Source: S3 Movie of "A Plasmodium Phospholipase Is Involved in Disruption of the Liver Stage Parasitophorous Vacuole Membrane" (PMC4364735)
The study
The authors study PbPL, a phospholipase of the malaria parasite Plasmodium berghei, in the liver stage. Inside hepatocytes the parasite lies in a vacuole bounded by the parasitophorous vacuole membrane (PVM). They compare wild-type parasites, parasites lacking PbPL, and knockout parasites with the gene put back (complemented).

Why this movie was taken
It is the complemented example (line CMP2, V5-tagged PbPL under its own promoter) in a live-imaging assay of the PVM. Human HepG2 cells express GFP (green); the parasite expresses cytosolic mCherry (red). An intact PVM keeps host GFP out of the vacuole, so GFP inside it would report loss of the barrier. Left panel: GFP alone, with clock; right panel: GFP and mCherry merged. Confocal line scanning, 63x objective, one frame every 10 min, clock 0 to 710 min, starting around 55 h after infection with parasites shortly before or in the cytomere stage. Scale bar 10 µm.

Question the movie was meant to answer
What happens to the parasite, its vacuole and the host cell over these 12 hours, and does host GFP stay out of the vacuole or enter it, and when?

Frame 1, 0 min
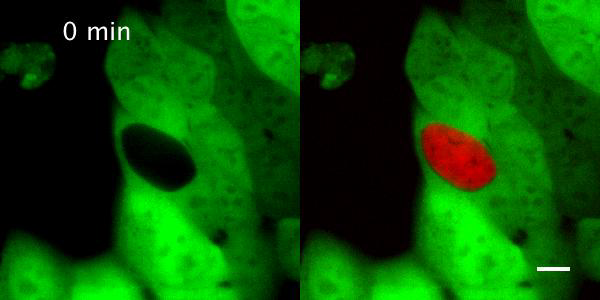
A late liver-stage *P. berghei* parasite is growing inside a HepG2 cell, enclosed by its own plasma membrane and, outside that, by the PVM. At this age the parasite is a single multinucleate schizont. In work on this stage, its plasma membrane later folds inward around the nuclei (the cytomere stage) and pinches off thousands of merozoites. The PVM then breaks down, the merozoites mix with host cytoplasm, and the dying host cell detaches and releases them in merosomes. PbPL, a phospholipase, is a candidate for attacking the PVM lipids; here the gene has been put back, so the parasite tests whether restoring it restores exit.

For now the barrier holds. Host GFP fills the cytoplasm but is excluded from the vacuole, leaving a sharply bounded void that parasite mCherry occupies completely. GFP is small enough to pass through any sizeable breach, so the PVM has no large hole, although the parasite plasma membrane would also keep GFP out of the parasite itself. The schizont is a smooth oval of about 25 by 15 µm, and its mCherry is nearly continuous, with small dark patches that are probably nuclei or organelles. It has not visibly divided into cytomeres. The host is still spread and attached among its neighbours, with no sign of dying.

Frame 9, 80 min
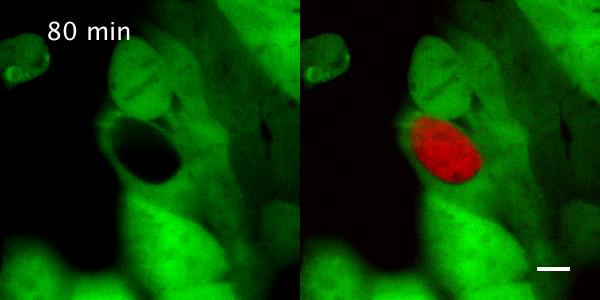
The schizont is still in its sealed-vacuole phase 80 minutes on: host GFP stays out, and parasite mCherry still fills the void right to its edge. The faint haze at one end of the void is probably light from host cytoplasm above or below the sloping vacuole, since a real breach should let GFP spread all round the parasite. The parasite keeps its smooth oval shape and nearly the same size, with fine dark patches but no clefts, so any cytomere division is not yet visible. Restored PbPL, if already made, has not opened the PVM.

The host remains attached. The main change is in an adjacent cell, which rounds up between 50 and 70 min and by 80 min has a straight GFP-poor bar across its middle, probably a metaphase plate. Its rounding opens a gap beside the host, whose margin sends out small protrusions near the vacuole. This probably reflects the neighbour's division rather than parasite exit, and suggests that the culture tolerates the imaging.

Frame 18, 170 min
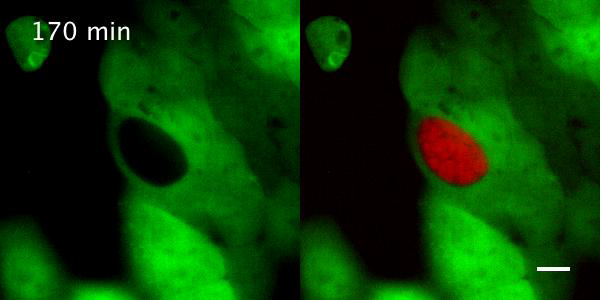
The PVM barrier still holds at 170 min. Host GFP stays outside a sharp-edged void that the parasite fills, and the faint haze along one flank lies beside the bright neighbouring cytoplasm, as out-of-focus light would. Parasite mCherry becomes somewhat more mottled, and by 160 min thin dark lines begin to outline rounded patches a few micrometres across. This could be the start of membrane infolding around groups of nuclei, although nuclei or organelles alone could also make such gaps, and the lines do not yet form complete boundaries.

The neighbour completes mitosis, confirming that the GFP-poor bar was a metaphase plate. By 100 min a gap has opened along the bar's line between two daughters, and by 110 min they are distinct rounded cells. From 120 min they flatten and re-spread, closing most of the space around them. While rounded, the nearer daughter presses against the host and flattens the adjacent side of the vacuole, which then regains its oval outline. The PVM and parasite therefore yield to pressure without leaking. A cluster of GFP-filled blebs near the vacuole at 100 min is almost gone by 120 min, so it probably reflects cortical activity during division rather than host death.

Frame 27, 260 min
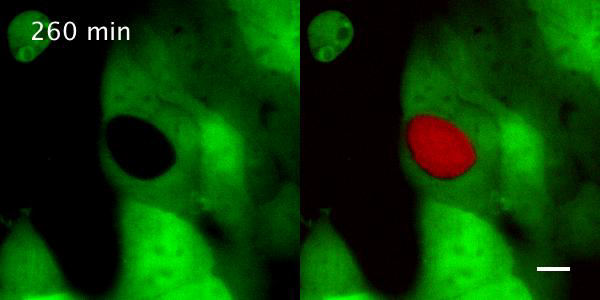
The parasite is probably moving through cytomere division towards merozoites, still behind a closed PVM. From 180 to 210 min, dark lines divide its mCherry into rounded patches a few micrometres across, as expected if the plasma membrane is folding inward around groups of nuclei. At 220 min this mesh fades within one interval into a fine, nearly even grain. Subdivision into merozoite-sized units too small to resolve would explain that, but a shift in focal plane could also contribute, and no individual merozoites can be seen.

Host GFP remains excluded. The haze along the flank has gone, leaving the void uniformly dark, which supports out-of-focus light rather than a leak. The parasite is slightly rounder but has not dispersed.

The host stays attached, and a seam appears from about 220 min between the vacuole's surroundings and a brightening region beyond, probably a border with a thickening neighbour. Small GFP-filled blebs gather near this border from about 250 min; which cell makes them is unclear. Another nearby cell is rounded with a plate-like bar from about 200 to 220 min, has lost the bar by 230 min and re-spreads, consistent with mitosis.

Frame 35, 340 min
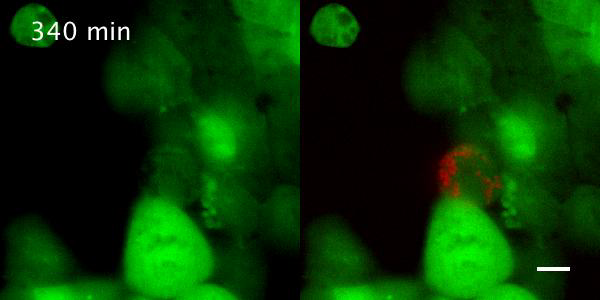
The PVM gives way between 290 and 310 min, probably by 300, and parasites begin mixing with host cytoplasm. GFP is still excluded at 290 min. At 300 min it lies faintly across the whole vacuole, at about a fifth of the surrounding level in the centre, while the mCherry mass keeps its oval outline but shrinks by about a sixth in cross-section. Permeabilization therefore probably precedes dispersal. The host is already contracting, however, and cytoplasm gathered above and below the vacuole could add faint light; the lost boundary at 310 min is the firm evidence of rupture.

By 310 min mCherry forms a crescent; by 340 min it lies in small clumps, probably merozoites, around a parasite-poor centre that may hold the host nucleus. Such rapid scattering suggests that division was largely complete; in earlier work the PVM ruptured only after the parasite membrane had enclosed individual merozoites (PMC3164640). mCherry staying in clumps suggests that the parasites' own membranes are intact.

The host collapses over the same interval, pulling from its neighbours at 300 min and rounding by 310, probably as its adhesion and cytoskeleton fail. In HeLa cells, cortical actin detaches from the host membrane after PVM rupture (PMC5388802). Host GFP then dims, through leakage or a shift out of focus. Timely rupture fits restored PbPL function, but this cell alone cannot prove PbPL caused it. No merosome has left yet.

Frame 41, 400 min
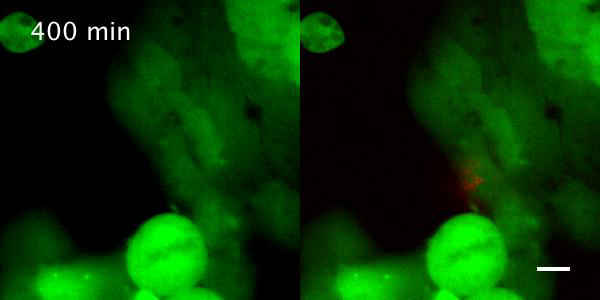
The infected host is probably lifting off the cell layer with its parasites inside, the step that precedes merosome release. The mCherry area in the focal plane shrinks steadily from about 18 µm across at 340 min to about 6 µm at 400 min, leaving a soft haze as expected from parasites above or below the plane. Shrinkage of the host or loss of parasites could contribute, but no separate merosome is seen leaving.

Until then the clumps rearrange between frames and by 360 to 370 min extend into the parasite-poor centre, so the parasites are not fixed in place and no GFP-free vacuole re-forms. Their mCherry stays granular, suggesting that most remain intact.

Neighbouring cells appear to close over the vacated space by 400 min, while the GFP-filled blebs beside the host fade by about 370 min. The bright cell touching the host rounds up, and the plate-like bar forming in it at 340 min is a clear metaphase plate from 350 min. It stays rounded and bright with no sign of separating by 400 min, so it does not share the host's collapse, although its slow mitosis leaves some light stress possible.

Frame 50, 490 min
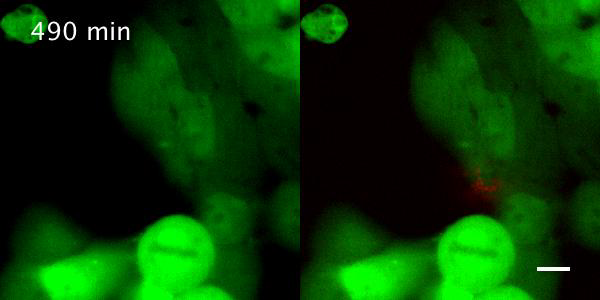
The parasites have not left: the infected host, or what remains of it, probably stays loosely tethered beside its neighbours, mostly out of the focal plane. Parasite mCherry has softened to a haze by 420 min, sharpens slightly at 430 min, blurs again by 460 min, and returns as fine grains by 480 to 490 min in nearly the same place. This fits a detached, bobbing mass better than steady loss, and weakens loss of parasites as the reason for the earlier shrinkage. The grains suggest that at least some merozoites keep intact membranes about three hours after PVM rupture. At 490 min little host GFP surrounds the in-focus grains, so the host has probably leaked much of it. In other work the membrane of freshly detached cells was intact and lost its integrity as they aged (PMC3164640). No separate merosome is seen.

The adjacent mitotic cell is still in metaphase after about 140 min. Its plate tilts back and forth from 410 to 430 min but never splits, whereas the first neighbour divided within about half an hour. This suggests a delayed spindle checkpoint, possibly from light stress.

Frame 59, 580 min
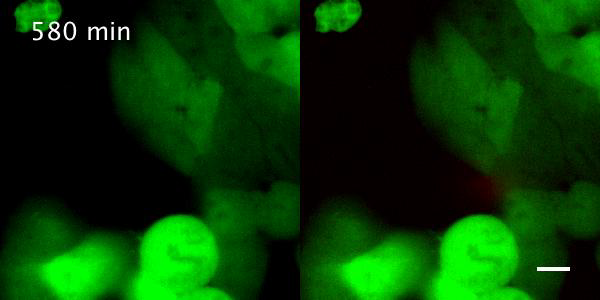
The parasites remain in the host remnant, or are at least held beside it, and no merosome is seen leaving. At 500 min parasite mCherry is sharper than before, a cluster of separate grains about 1 to 1.5 µm across. That is close to merozoite size and supports individual parasites with closed membranes about 200 min after PVM rupture. GFP around them is well under half its level at 380 min, so the host has probably lost most of its cytosol. From 510 min the grains blur, and by 580 min only a dim haze persists in the same place. The mass probably moved out of focus again, though gradual parasite lysis or bleaching could add to the dimming.

The neighbour in prolonged metaphase still has not divided after about 230 min. From 510 min its plate appears shorter and swings widely between frames, steep at 540 min and curved at 550 to 560 min. It looks straight again at 570 min, then broken and S-shaped at 580 min. The rotating spindle probably accounts for some of these changes, but the break suggests that chromosome alignment is beginning to fail during prolonged arrest. A rounded cell farther away seems to show a plate at 540 min and then flattens, so the arrest may not be culture-wide.

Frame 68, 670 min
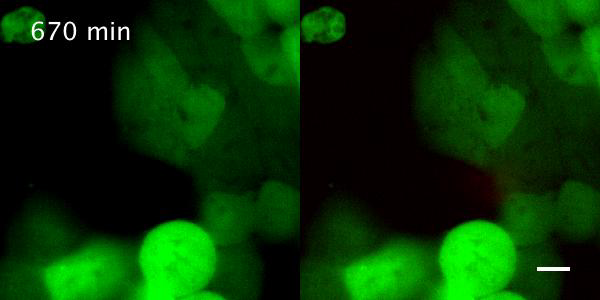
The parasites are probably still held in or beside the host remnant, more than six hours after PVM rupture. A dim mCherry haze stays at the edge of the cell-free gap from 580 to 670 min, with no clear loss and no separate merosome leaving. This steadiness makes continuing lysis or bleaching less likely as the main cause of the earlier dimming and favours a mass resting out of focus. However, no grains can be resolved, so the frames no longer show whether merozoites are intact. No host GFP returns around them, as expected if the host cytosol has been lost.

The arrested neighbour loses its chromosome plate: the bar breaks into scattered patches by 610 min, partly re-forms at 620 min, then disperses into faint mottling by 660 to 670 min. The cell stays round without cleaving, and small blebs appear briefly at 660 min. Chromosome scattering in prolonged arrest is likely; mitotic slippage or early death is possible, but it has not re-spread.

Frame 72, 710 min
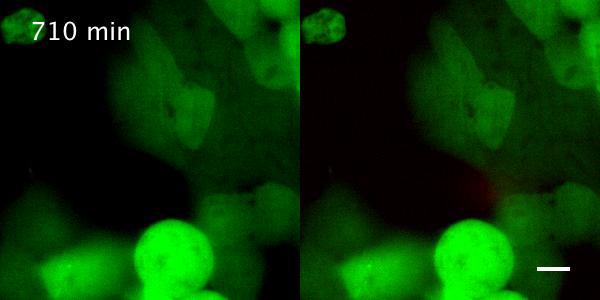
The parasites end the recording probably still in or beside the host remnant, nearly seven hours after PVM rupture. Their dim mCherry haze keeps its place at the edge of the cell-free gap with no consistent loss, no host GFP returns around it, and no merosome is seen leaving. Still culture may explain this: in HeLa cells, merosomes appeared only when the medium was pipetted, so shear seems to be needed (PMC5388802). Without resolvable grains, whether these merozoites are still intact remains unknown.

The arrested neighbour blebs again at 680 min, then smooths its surface by 700 to 710 min. Blebs that retract suggest an active, contractile cortex, so this cell is probably still alive. It stays round, with scattered GFP-poor patches and no cleavage or re-spreading, which gives no sign of completed mitotic slippage.

Over the 12 hours, the PVM excluded host GFP until 290 min, probably admitted it by 300 min, and had clearly given way by 310 min, when parasites mixed with the cytoplasm of the collapsing host. Restored PbPL is therefore compatible with efficient rupture, but its contribution requires comparison with many knockout and wild-type parasites.

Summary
The *P. berghei* schizont grows behind two barriers, its own plasma membrane and the PVM. From 0 to 290 min host GFP stayed out of the vacuole. Parasite mCherry became divided into rounded patches at about 160 to 210 min and finely grained from 220 min, probably as cytomeres formed and divided into merozoites, although focus could contribute.

At 300 min faint GFP lay across the whole vacuole while the parasite mass kept its oval outline and the host began to contract. By 310 min the vacuole was lost, parasites were mixing with host cytoplasm, and the host had rounded up. PVM opening therefore probably precedes dispersal and accompanies host collapse, as expected for parasite exit.

The parasite mass then left focus, probably as the host detached. Separate merozoite-sized grains returned by 500 min with much less GFP around them, suggesting that the host had lost its cytosol while some parasites kept closed membranes. From 580 to 710 min only a dim mCherry haze persisted.

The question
For the barrier the answer is clear to within 20 min: GFP stays out through 290 min, is probably inside by 300 min and has certainly lost its barrier by 310 min. The 300 min frame alone is not decisive. In the companion knockout movie, the rounding host (490 to 570 min) made GFP in the void rise by a similar modest step, which reversed when the host re-spread, as out-of-focus light would. In the companion wild-type movie, GFP at 260 min was much stronger inside a still-compact mass, and parasites scattered from 270 min, which supports opening before dispersal. The 10 min interval hides the exact moment and the first site of opening.

For the parasite's fate the answer is partial. Cytomeres are only suggested, host detachment is inferred from the shrinking in-focus mass (340 to 400 min), and no merosome is seen leaving. The companion wild-type parasites also stayed in place to the end, and merosomes in culture needed shear to form (PMC5388802), so this is not evidence of failed exit. Rupture here resembles wild type and contrasts with the knockout, whose void was still dark at 710 min, but one cell of each cannot show that PbPL caused it.

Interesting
1. The vacuole flattened when a dividing neighbour pressed on the host (about 110 min), then regained its oval shape without leaking. The PVM may tolerate strain until it is actively weakened. The deformation is clear, the inference tentative; compressing infected cells at different stages, with and without PbPL, would test it.

2. Host rounding began within the same 10 min as the probable PVM opening. Released parasite proteases or calcium influx might trigger it. Yet the companion knockout host rounded up around its vacuole and re-spread without lasting GFP entry, so rounding does not need full rupture. The timing is solid, the cause unknown. Faster imaging with a calcium or adhesion reporter, with and without protease inhibitors, would establish the order.

3. A neighbour touching the host held a metaphase plate from 350 min, lost it from about 610 min and never divided. Mitotic arrest is likely; light stress or material from the dying host could cause it. A link to infection is speculative. Chromosome labelling and mitotic timing near ruptured hosts, near uninfected cells and at lower light doses would separate these.

